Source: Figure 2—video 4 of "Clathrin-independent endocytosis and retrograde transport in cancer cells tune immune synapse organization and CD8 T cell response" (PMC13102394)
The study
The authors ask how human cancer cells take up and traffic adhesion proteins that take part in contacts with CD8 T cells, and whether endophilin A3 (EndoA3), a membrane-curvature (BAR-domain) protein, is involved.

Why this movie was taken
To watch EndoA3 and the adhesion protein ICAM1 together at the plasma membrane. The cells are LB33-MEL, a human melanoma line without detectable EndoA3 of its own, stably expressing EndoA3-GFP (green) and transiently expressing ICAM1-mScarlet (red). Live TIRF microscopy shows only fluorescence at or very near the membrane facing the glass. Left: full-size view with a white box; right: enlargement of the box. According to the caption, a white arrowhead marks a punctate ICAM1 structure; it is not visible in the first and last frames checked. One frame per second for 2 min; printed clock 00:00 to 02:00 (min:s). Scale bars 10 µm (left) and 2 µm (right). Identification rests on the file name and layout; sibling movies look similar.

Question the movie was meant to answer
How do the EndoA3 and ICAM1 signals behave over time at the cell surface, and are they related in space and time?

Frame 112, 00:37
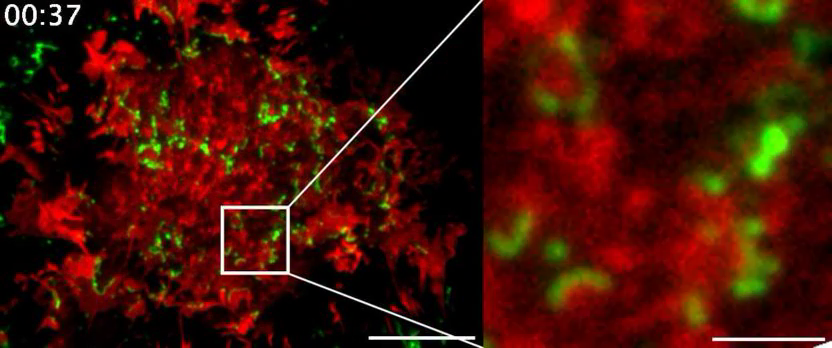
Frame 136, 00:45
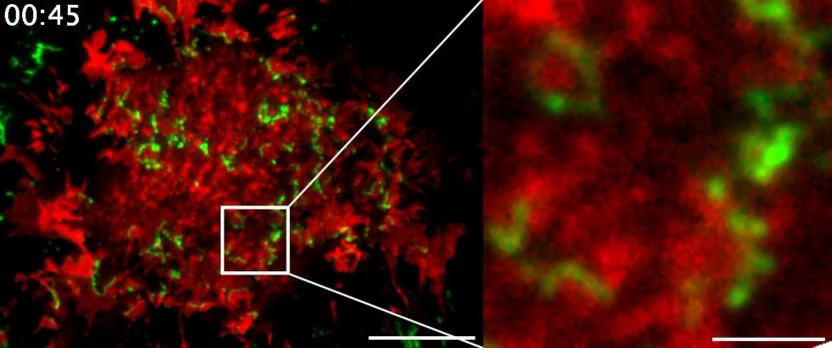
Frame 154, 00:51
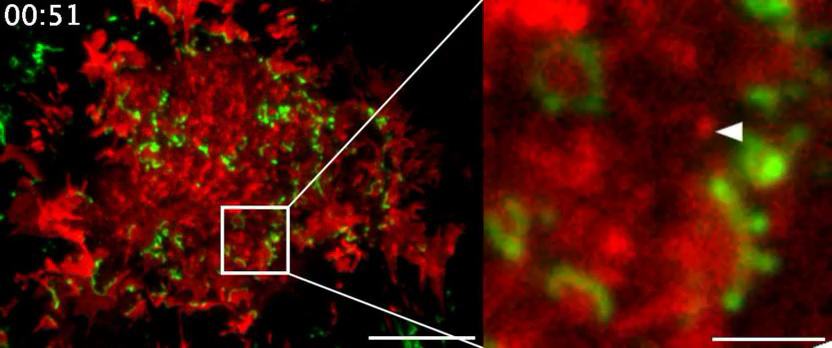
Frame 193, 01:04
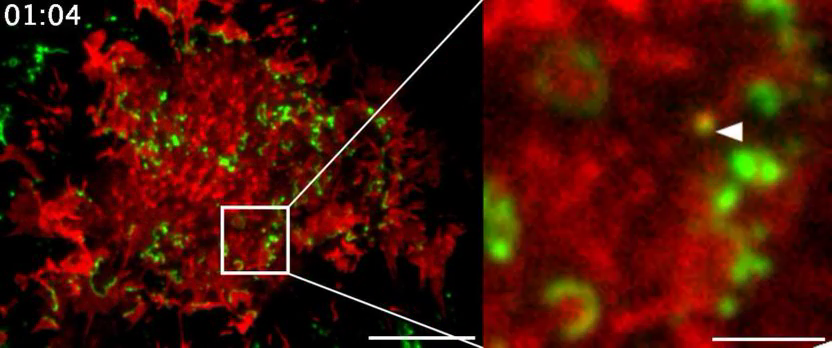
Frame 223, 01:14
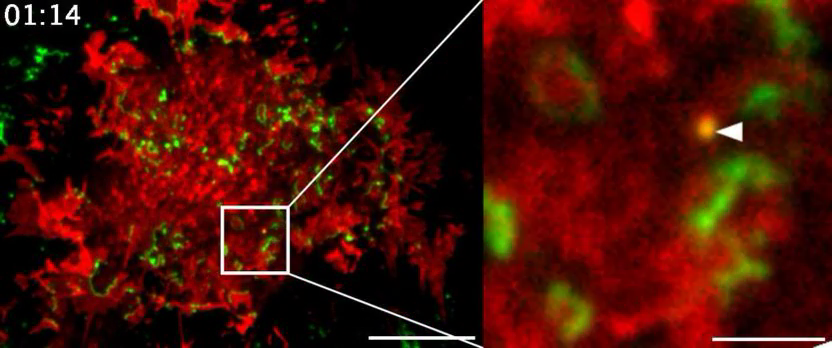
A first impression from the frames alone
Linear EndoA3 structures repeatedly curl into arcs or loops and then compact. Seen: the rod becomes an arc, then a hook by about 01:01, and a compact spot by about 01:25. The neighbouring thread closes into a loop by about 00:51–00:54 and becomes a compact blob later. The branched structure closes into a ring by about 01:21, then fills and becomes two-lobed. The notes describe each case separately, but together they suggest a recurring route. Inference: BAR-coated tubules may bend, fuse end to end or constrict, or curved membrane may be rotating or tilting in the TIRF field. No co-departing ICAM1 is seen in these cases.

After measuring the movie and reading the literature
EndoA3 threads curl into loops, and uncurl
In this melanoma cell one short thread of the membrane-bending protein EndoA3 clearly curls into a hook and collapses to a spot, but in three scored cells uncurling was about as common as curling, so there is no sign of a general one-way route.

The needed comparison came out against the first reader's route: over three cells, curling was not commoner than uncurling. The tests of cause (super-resolution, EM, actin or dynamin perturbation) cannot be run on these movies.

EndoA3 is a crescent-shaped protein that coats and bends membrane. In this TIRF movie of a melanoma cell it marks dots, short threads, branches and rings. Three threads were said to curl, close and compact.

One of the three does. A rod becomes a Y, an arc, a hook, a small near-ring and a spot. While it curls, its contour stays about 1.3 to 1.6 um and the gap between its tips falls from 0.78 to 0.50 of that contour, so it bends in plane. In the collapse, the ring dims, measured green falls by about half and one rim point brightens. Green then partly recovers and the spot elongates again. ICAM1 is at background during the collapse.

The other two are partial. The edge thread closes and thickens, but a hole reappears and it ends as a short line. The branch makes a ring because a neighbouring thread joins one arm.

I then scored isolated EndoA3 objects over the fields of three cells. Long-to-short against short-to-long changes were 33/23, 66/73 and 48/56, together 147/152. Curling against uncurling at kept area was 148/171. Holes closed 3 times and opened 4, too few to judge. Two results are not balanced: this cell leans weakly to shortening (p=0.23), and the HeLa cell leans clearly to growth, 162 against 110. The tracker recovers both the rod's collapse and an arc in video 2 that straightens over two minutes, though the short-window score misses the slow arc. Splitting and merging objects are left out, and small loops are poorly resolved.

Bent threads close in videos 2 and 5, the first being this same recording. Rings shrink or fade in videos 1, 2 and 6. No other movie shows the full sequence.

The paper already describes circular and 'lasso-like' EndoA3 structures and shows rings disappearing. Elsewhere, the BAR protein Bin1 forms rings from which tubes grow. What is left as new is the two-way count and the rod's time course.

My reading is that EndoA3 threads change shape reversibly, without a general one-way route (about 75%). A minority curl-and-collapse route rests on one event (about 10%). Tubule nature, tilt, joining by fusion and uptake are inferences.

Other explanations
1. Ordered line-loop-spot route as a general rule. For: the rod (1 of 3 named structures); rings shrinking in videos 1 and 6. Against: 148 curl vs 171 uncurl and 147 vs 152 over 3 cells, reopening, straightening, growth bias in HeLa, no measurable ICAM1 leaving. About 5%; as a minority route, about 12%.
2. Tilt or depth change in the evanescent field. For: the rod's spot is brighter than the thread (smoothed peak about 123 to 250) and elongates again. Against: contour is steady while the hook curls in plane, so it can explain the collapse, not the curling. About 8% as main cause; plausible contributor at the end. Untested.
3. Chance overlap of separate structures. For: the branch ring includes a neighbouring thread; a separate dot runs between rod and edge thread. Against: the rod was followed at 1 s through the curl. Negligible for the rod, substantial for the branch.
4. Display artefact, drift, repeated frames. Against: uniform triplets, stable green field brightness, neighbours deforming differently. Very unlikely.

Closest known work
Nearest: PMC13102394 (source, opened by keyword passages plus figures): same cells and protein, EndoA3 rings and lassos around ICAM1 that shrink or vanish. Left as new: the two-way count and the rod's time course.
PMC7081352 (opened, keyword passages): EndoA3-GFP on CD166-positive tubular invaginations, some fission, short TIRF lifetimes; no curling loops in the passages seen.
PMC10281672 (opened, keyword passages): Bin1, another BAR protein, and caveolin-3 form rings from which tubes grow, live and on bilayers. Same ring-and-tube geometry; ring-to-tube order, other protein and cell.
PMC12457278 (opened, keyword passages): review of endophilin-A coats on tubules; no live curling in the passages seen.
PMC4750063 (not opened; search text only): simulated BAR rods forming a transient network before tubules.

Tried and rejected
Checks returned nothing (probably timed out) and were replaced by checks. Hole tracking found few loops and missed the rod's small ring. In the full view the rod lies beside the printed box line, so a check ran the control on downsampled zoom data. Video 2 was dropped from pooling: its full view matches this movie best at the same second (difference 1.63, against about 3.0 one second away and 9.93 fifty seconds away), so it is the same recording. GFP bleed into red was considered and disfavoured: at the brightest rod spot red is at background. The area-kept curl score was added on review; its video 2 control was negative, so it speaks only for changes within about 15 s.

